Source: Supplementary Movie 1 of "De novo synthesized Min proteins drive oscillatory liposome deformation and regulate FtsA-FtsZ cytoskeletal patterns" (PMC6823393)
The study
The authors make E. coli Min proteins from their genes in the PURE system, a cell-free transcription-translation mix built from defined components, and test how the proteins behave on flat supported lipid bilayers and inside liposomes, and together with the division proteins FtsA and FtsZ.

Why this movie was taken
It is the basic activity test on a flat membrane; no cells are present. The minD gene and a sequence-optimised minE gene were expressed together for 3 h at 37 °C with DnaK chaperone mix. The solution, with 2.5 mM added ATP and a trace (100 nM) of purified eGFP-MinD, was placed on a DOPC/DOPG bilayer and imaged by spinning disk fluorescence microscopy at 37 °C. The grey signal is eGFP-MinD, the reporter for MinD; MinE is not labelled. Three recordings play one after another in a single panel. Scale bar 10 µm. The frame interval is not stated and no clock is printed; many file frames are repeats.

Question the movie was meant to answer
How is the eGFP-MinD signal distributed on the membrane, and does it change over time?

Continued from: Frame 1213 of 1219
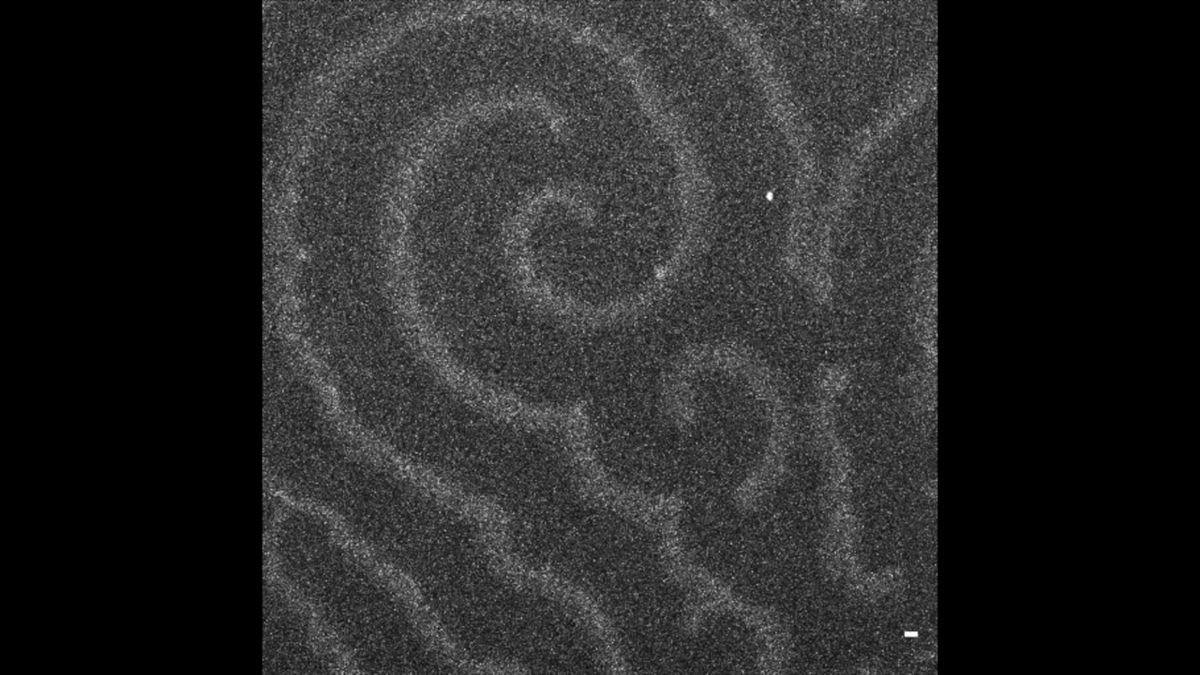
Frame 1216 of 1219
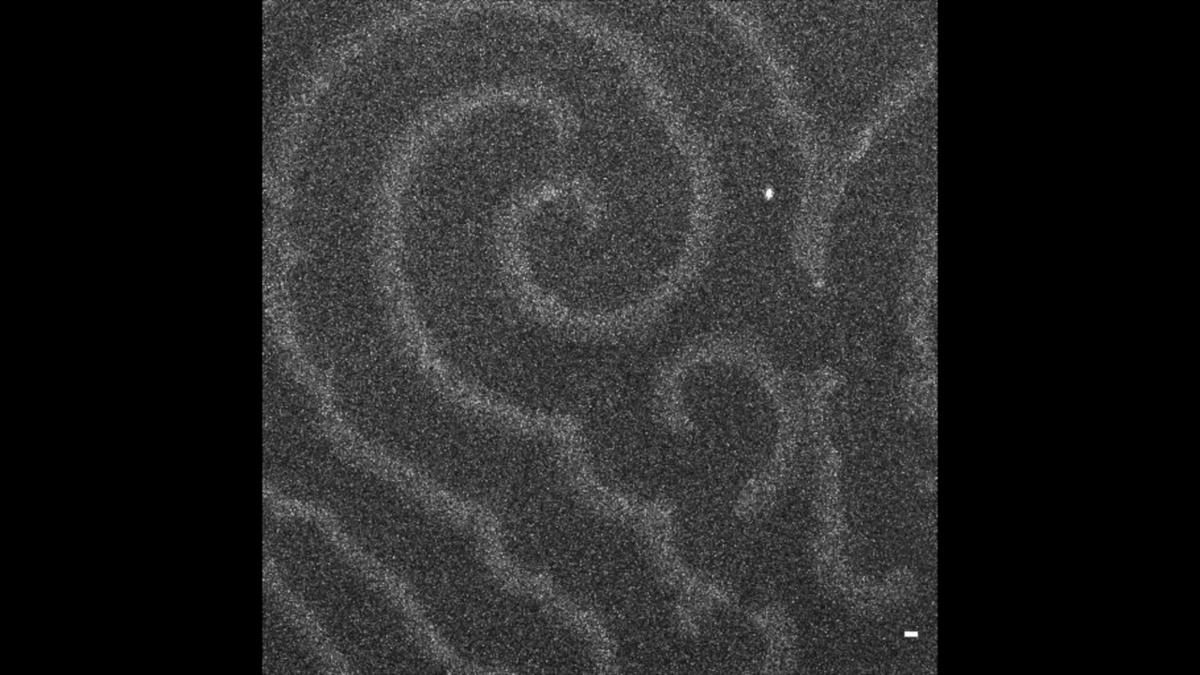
The two MinDE sources keep cycling into the last frames, with eGFP-MinD contrast undiminished. The large core's crests move outward about 8 µm, apparently a single recorded step. Its upper MinD arm hooks further clockwise, so the two arm ends are now about 65 µm apart rather than 70, still unjoined. The small core's tip keeps curling counterclockwise.

The clearest changes are collisions. The small core's outer arm and the far-side wave advance into contact along their upper parts, but MinD has not yet cleared there. In the V beyond the cores, the fusion point moves up about 30 µm while the stem's end clears only about 10 µm, so the stem briefly lengthens: MinD fronts merge first, and MinE-driven release probably follows.

At the far lower-left edge, the link between crests is no longer visible; it either cleared or moved out of the field.

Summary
MinD-ATP binds the anionic bilayer and recruits more MinD. From other work, MinE then stimulates hydrolysis and releases it, and nucleotide exchange lets it rebind. In this cell-free mix, that cycle produced self-renewing travelling waves in all three recordings, timed here only in file frames. In the first (frames 25 to 406), gently curved MinD bands about 90 to 110 µm apart passed once per about 77. In the second (430 to 811), a two-armed, clockwise spiral sent out arms about 55 to 75 µm apart, one per 45. In the third (838 to 1216), a two-armed clockwise core and a smaller counterclockwise core kept nearly the same rhythm, about 61 and 63, with arms mostly 75 to 85 µm apart. Their fronts repeatedly fused, cleared and reconnected, while the two tips of the large core slowly drifted apart. Relative band contrast held in each recording, so ATP and MinE showed no sign of running short; a dimming of the whole field near 913 is an imaging change. Frames 1 to 22, 409 to 427 and 814 to 835 are title cards.

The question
EGFP-MinD is distributed in bands, either gently curved and roughly parallel or wound into spirals, separated by membrane with much less signal. The pattern changes continuously: bands travel, cores rotate and collisions remodel the fronts. The movie answers both parts clearly. Frames 25 to 406 show translation, with MinD rising over about 20 µm at the front and falling over about 10 µm at the rear; 430 to 811 show outward spiral travel; 838 to 901 show counter-rotation; and 913 to 1213 show recurrence. It does not give absolute speed or period, MinE's position, or single-molecule exchange. It has no control lacking ATP or MinE. In the same study's liposome movie, the reporter eGFP-MinC stays on the membrane with MinD alone and in the lumen with MinE alone, without waves, which supports a need for both. A companion flat-membrane movie shows travelling waves becoming standing ones by 4 h, so these recordings do not show long-term stability.

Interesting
First, spacing and period rise together, so wave speed is similar in all three recordings, roughly 1.4 µm per file frame. The second recording shows the same trend inside one field: a neighbouring domain cycling faster (about 42) has closer waves and gains ground on the spiral. The source may set the rhythm while shared chemistry sets front speed. In purified systems, wavelength depends on the MinE:MinD ratio [PMC5473585]. Confidence is low across recordings, because frame intervals may differ. Timed recordings across MinD:MinE ratios would test it.

Second, both two-armed cores behave as two bound tips turning the same way, whose arms exchange tips once per wave. In the second recording the tips stay 25 to 30 µm apart; in the third they separate from about 39 to 62 µm. In a model of excitable media, and in work it cites, multi-armed spirals need same-sense tips less than a wavelength apart [PMC3732196], so the third core may be heading for two single spirals. I am confident of the exchange and drift, less so of the outcome. Longer recordings and labelled MinE would help.

Third, colliding fronts merge and then clear, and the V's junction zips along faster than either front (862, 913, 1216). This fits membrane just swept by MinE being unready to reload. The clearing is well supported, the mechanism moderately. Dual-colour MinD and MinE imaging, or changing MinE concentration, would test it.

